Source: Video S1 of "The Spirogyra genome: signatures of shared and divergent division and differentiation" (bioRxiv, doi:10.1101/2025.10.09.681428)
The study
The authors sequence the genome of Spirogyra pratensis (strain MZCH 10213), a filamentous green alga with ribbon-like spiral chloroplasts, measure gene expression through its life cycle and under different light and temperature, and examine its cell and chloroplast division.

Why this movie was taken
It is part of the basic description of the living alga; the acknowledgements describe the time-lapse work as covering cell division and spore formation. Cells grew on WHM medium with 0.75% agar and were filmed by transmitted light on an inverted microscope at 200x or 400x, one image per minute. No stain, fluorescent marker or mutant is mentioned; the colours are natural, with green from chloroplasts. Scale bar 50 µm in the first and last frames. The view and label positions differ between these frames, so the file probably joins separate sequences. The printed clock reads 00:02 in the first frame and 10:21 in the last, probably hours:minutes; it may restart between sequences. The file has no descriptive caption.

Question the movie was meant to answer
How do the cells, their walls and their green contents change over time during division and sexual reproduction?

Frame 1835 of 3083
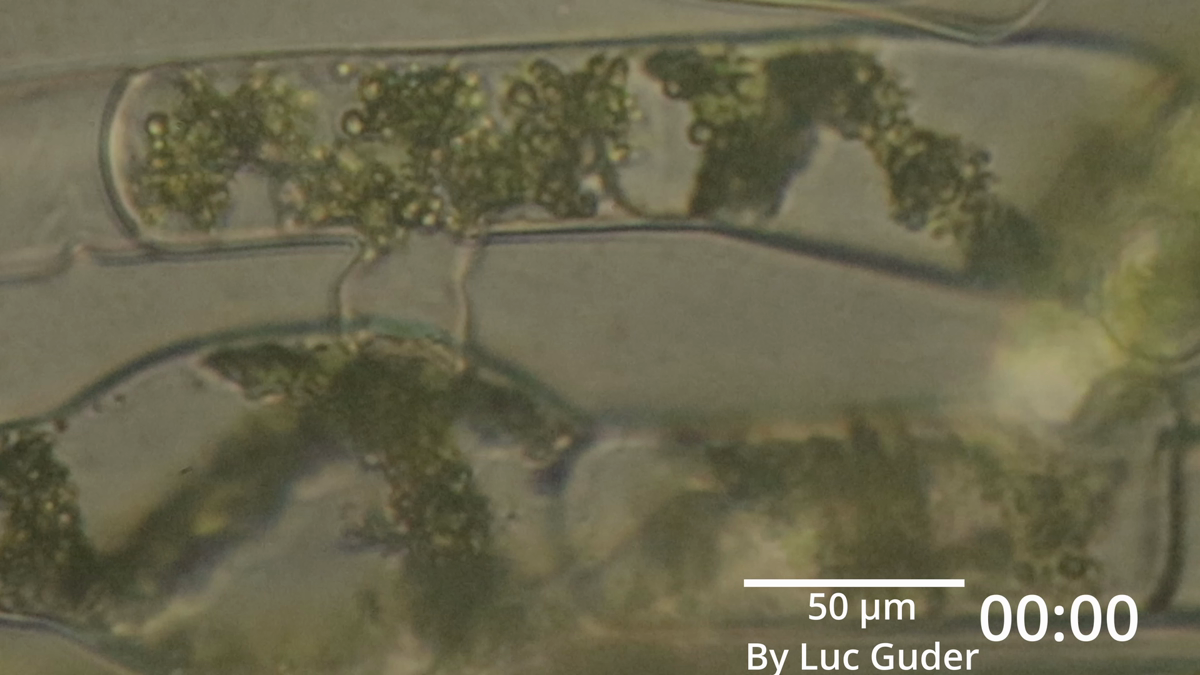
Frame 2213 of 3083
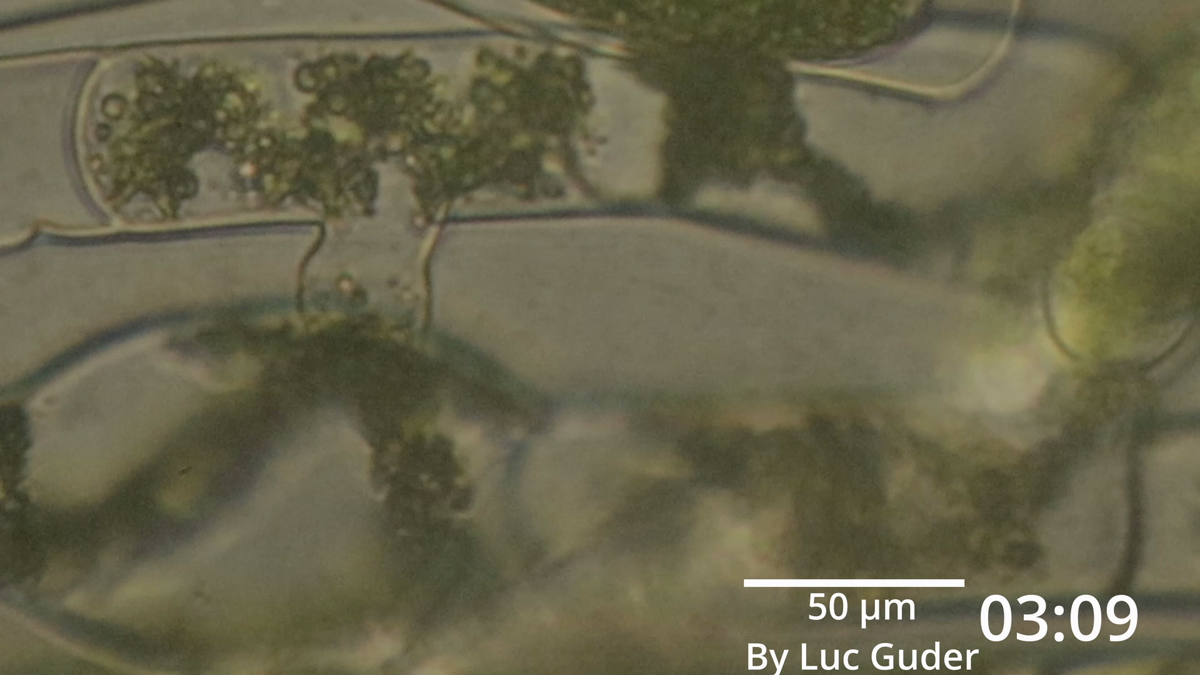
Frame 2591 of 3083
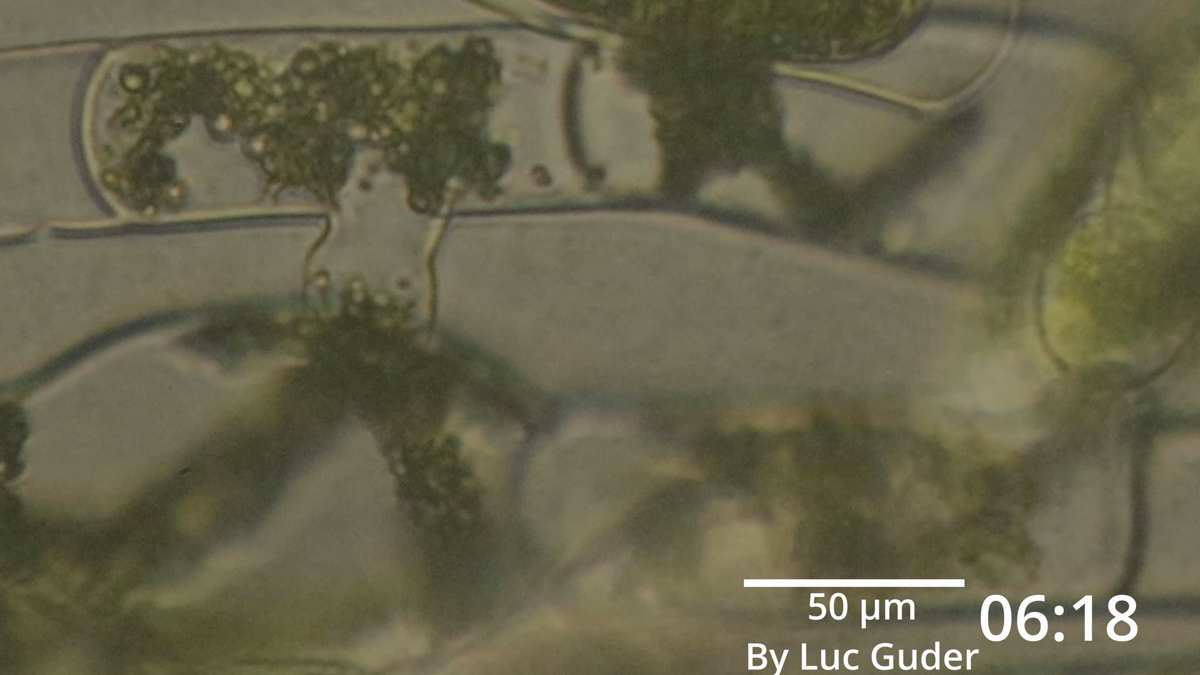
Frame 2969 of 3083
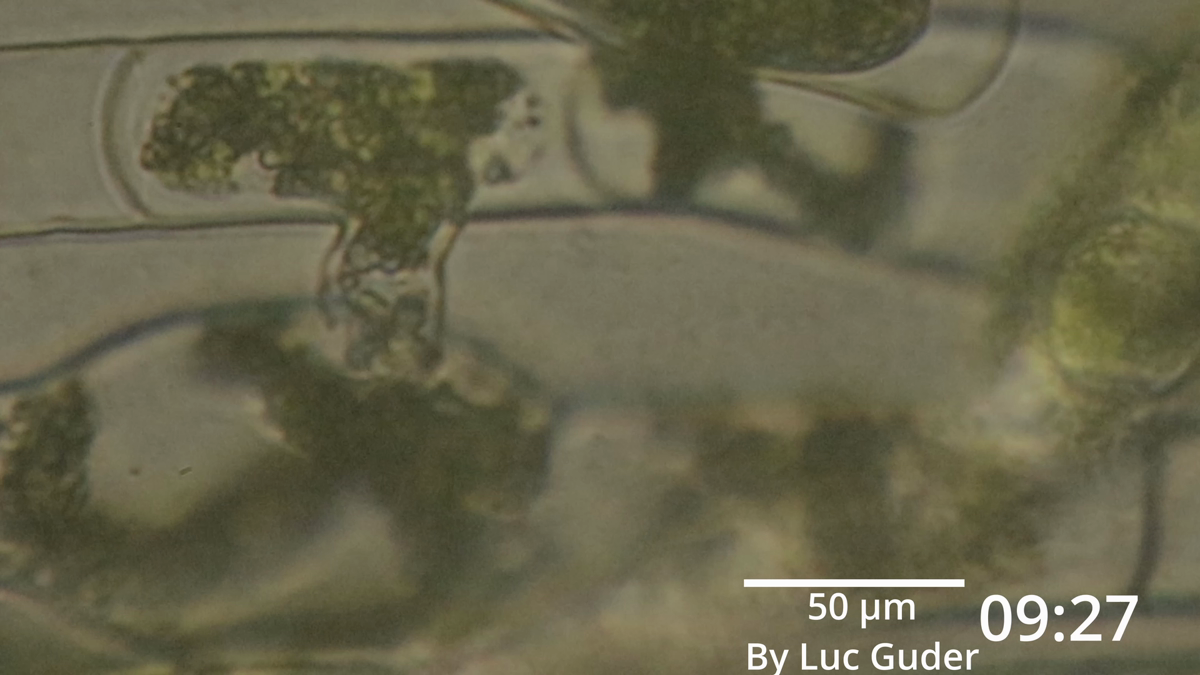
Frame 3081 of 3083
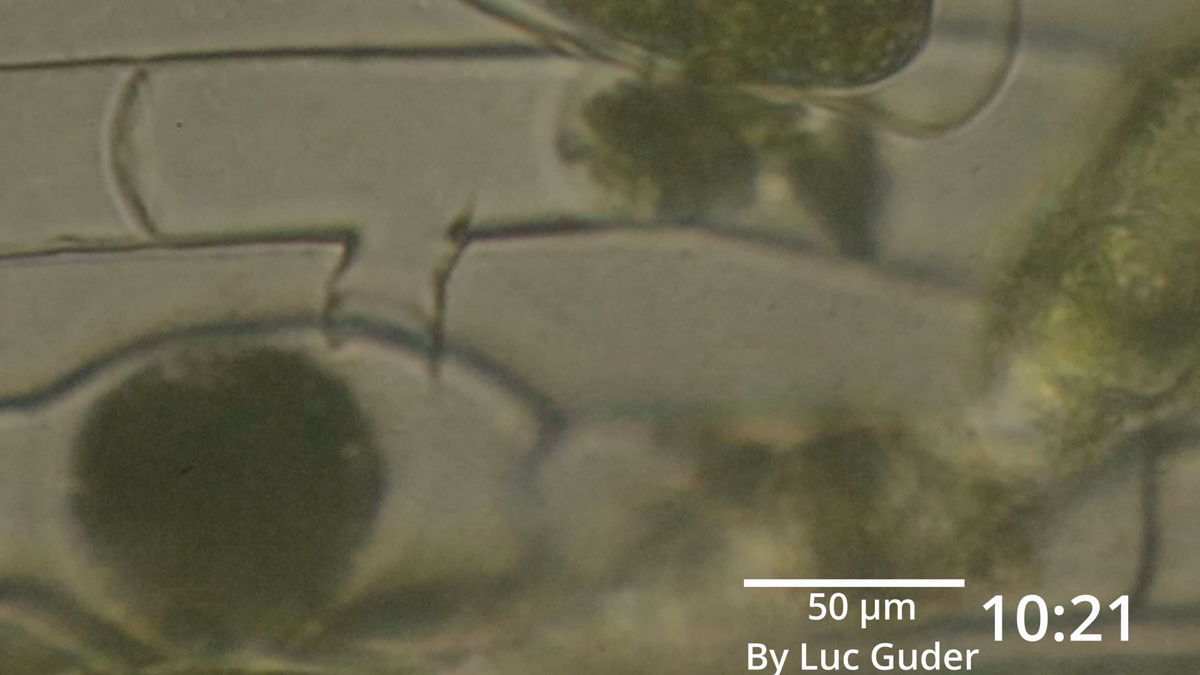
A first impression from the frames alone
The recipient rearranges before the donor's chloroplast arrives. In the frames and notes, the tube base is almost unchanged until 08:54. The recipient's chloroplast then drops away from 09:00, leaving a clear space across the base by about 09:15-09:18. Donor chloroplast enters the tube only at about 09:18-09:21. The usual description has an active donor moving into a passive recipient. Here the first large movement is in the recipient, so it may contract, make room, or react first to opening of the passage. Invisible donor cytoplasm or fluid could have arrived earlier and pushed the chloroplast aside.

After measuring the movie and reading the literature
Receiving cell moved first in one pair
In one of two timed mating pairs of the alga Spirogyra, a clear pocket opened in the receiving cell beneath the joining tube about 20 minutes before donor chloroplast entered, but that donor had already been shrinking for over four hours and in the other pair the donor moved first.

Spirogyra mates by passing one cell's whole contents through a tube into its partner. The first reader saw the receiving chloroplast drop away before donor chloroplast arrived and asked whether the recipient acts first. The tests that would settle this (membrane and vacuole markers, many pairs, osmotic or ablation experiments) cannot be run on this file, and the one further pair that can be timed came out against a general rule.

In the 400x pair the drop is real. Over six hours, almost no clear space lay beneath the tube (mean 1.4 um2, maximum 9.2, 128 kept frames). It reached 45 um2 at 09:00, dipped to 21, and rose to 150 by 09:18 while the recipient wall stayed put. Donor green entered the tube at 09:21, about 20 minutes later. Donor bulk motion began at 09:12-09:15. That shorter lead is less secure: if motion must persist for two frames, the tube base also starts at 09:12, level with the left donor area. The pocket is discrete, lies under a layer left at the wall line, and shrinks and regrows. The tube wall softens and the filament drifts, but the drift starts after the pocket, so focus alone is a poor explanation.

The description needs two corrections. The tube base was not quiet before 08:54: a dome on the recipient side rose into the tube near 05:45 and 06:45, more loosely near 07:48, and flattened. And the recipient was not first overall: the donor chloroplast left its end wall from 04:00-04:30 and its green area fell by roughly 30%. The recipient strand was also creeping inward from about 06:30.

In the 200x pair the donor started at 02:39-02:45 and the recipient near the tube at 02:51; no threshold put the recipient first, and the loosest gave a tie. Six-minute sampling and blur could hide a short lead. So recipient-first is 1 of 2 pairs.

The best reading, at about 60%, is a fusion event: contact opens, clear fluid or cytoplasm collects, the chloroplast is displaced, and the donor follows. This mechanism is inferred. Recipient contraction (about 25%) and vacuole pulsing (about 10%) remain.

The paper says only that protoplasts move to each other and spores form in the recipient; Figs 1, 2, 4 and 5 show no conjugation time course. The nearest opened paper, PMC10978657, describes the male protoplast migrating into the female cell, without recipient timing in the passages read. What remains is a one-pair detail of known gamete fusion, possibly covered by classical accounts I could not read.

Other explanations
1. Autonomous recipient contraction. FOR: creep from about 06:30; pocket precedes donor bulk motion by area and single-frame measures. AGAINST: the pocket opens only beneath the tube; the left strand stays near baseline until 09:09-09:12; the persistent-motion rule gives no lead over the left donor area; the second pair is donor-first. About 25%.
2. Contractile-vacuole or vesicle activity alone. FOR: domes rise and fall, pocket shrinks and regrows. AGAINST: no regular cycle measured at 3-min sampling. About 10%.
3. Focus or tilt artefact. FOR: tube-wall sharpness falls, walls drift. AGAINST: drift starts after the pocket; recipient wall steady. About 5%.
4. Splice or repeated frames. AGAINST: clock advances 3 min per kept frame, differences continuous. Below 1%.

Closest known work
Nearest opened: PMC10978657 (keyword passages): after papillae form, the male protoplast migrates into the female gametangium, citing Fowke & Pickett-Heaps 1971. Same process; the passages read give no recipient timing. Left as new: only the one-pair timing of a pocket and chloroplast withdrawal before donor entry.
PMC6533312 (opened, 28): gamete moves through the tube 'by amoeboid locomotion' from male to female. PMC11449217 (opened, 30): sexes named by which gamete migrates. PMC9763465 (35) and PMC8402014 (29), opened: nothing on order in the passages read. PMC4942458 (opened, 37): Closterium, protoplasts released from gametangial cells; different genus.
Classical accounts of Spirogyra gamete contraction and contractile vacuoles (e.g. Lloyd, 1920s) are remembered, not read, and may already contain this.

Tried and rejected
- End-wall curvature as a sign of donor turgor loss: dropped; the septum already bulged into the donor early and the left wall kept its curve after emptying.
- Patch registration as a drift test: unreliable after about 09:12 where contents move.
- 'Top of dark strand': locked onto the wall line. Strand lower edge fails after 09:12.
- Threshold sweep: order in pair 1 holds for single-frame rules, ties for left donor under two-frame rules at 3 and 4 sd; pair 2 never recipient-first.
- Further 200x events not timeable.

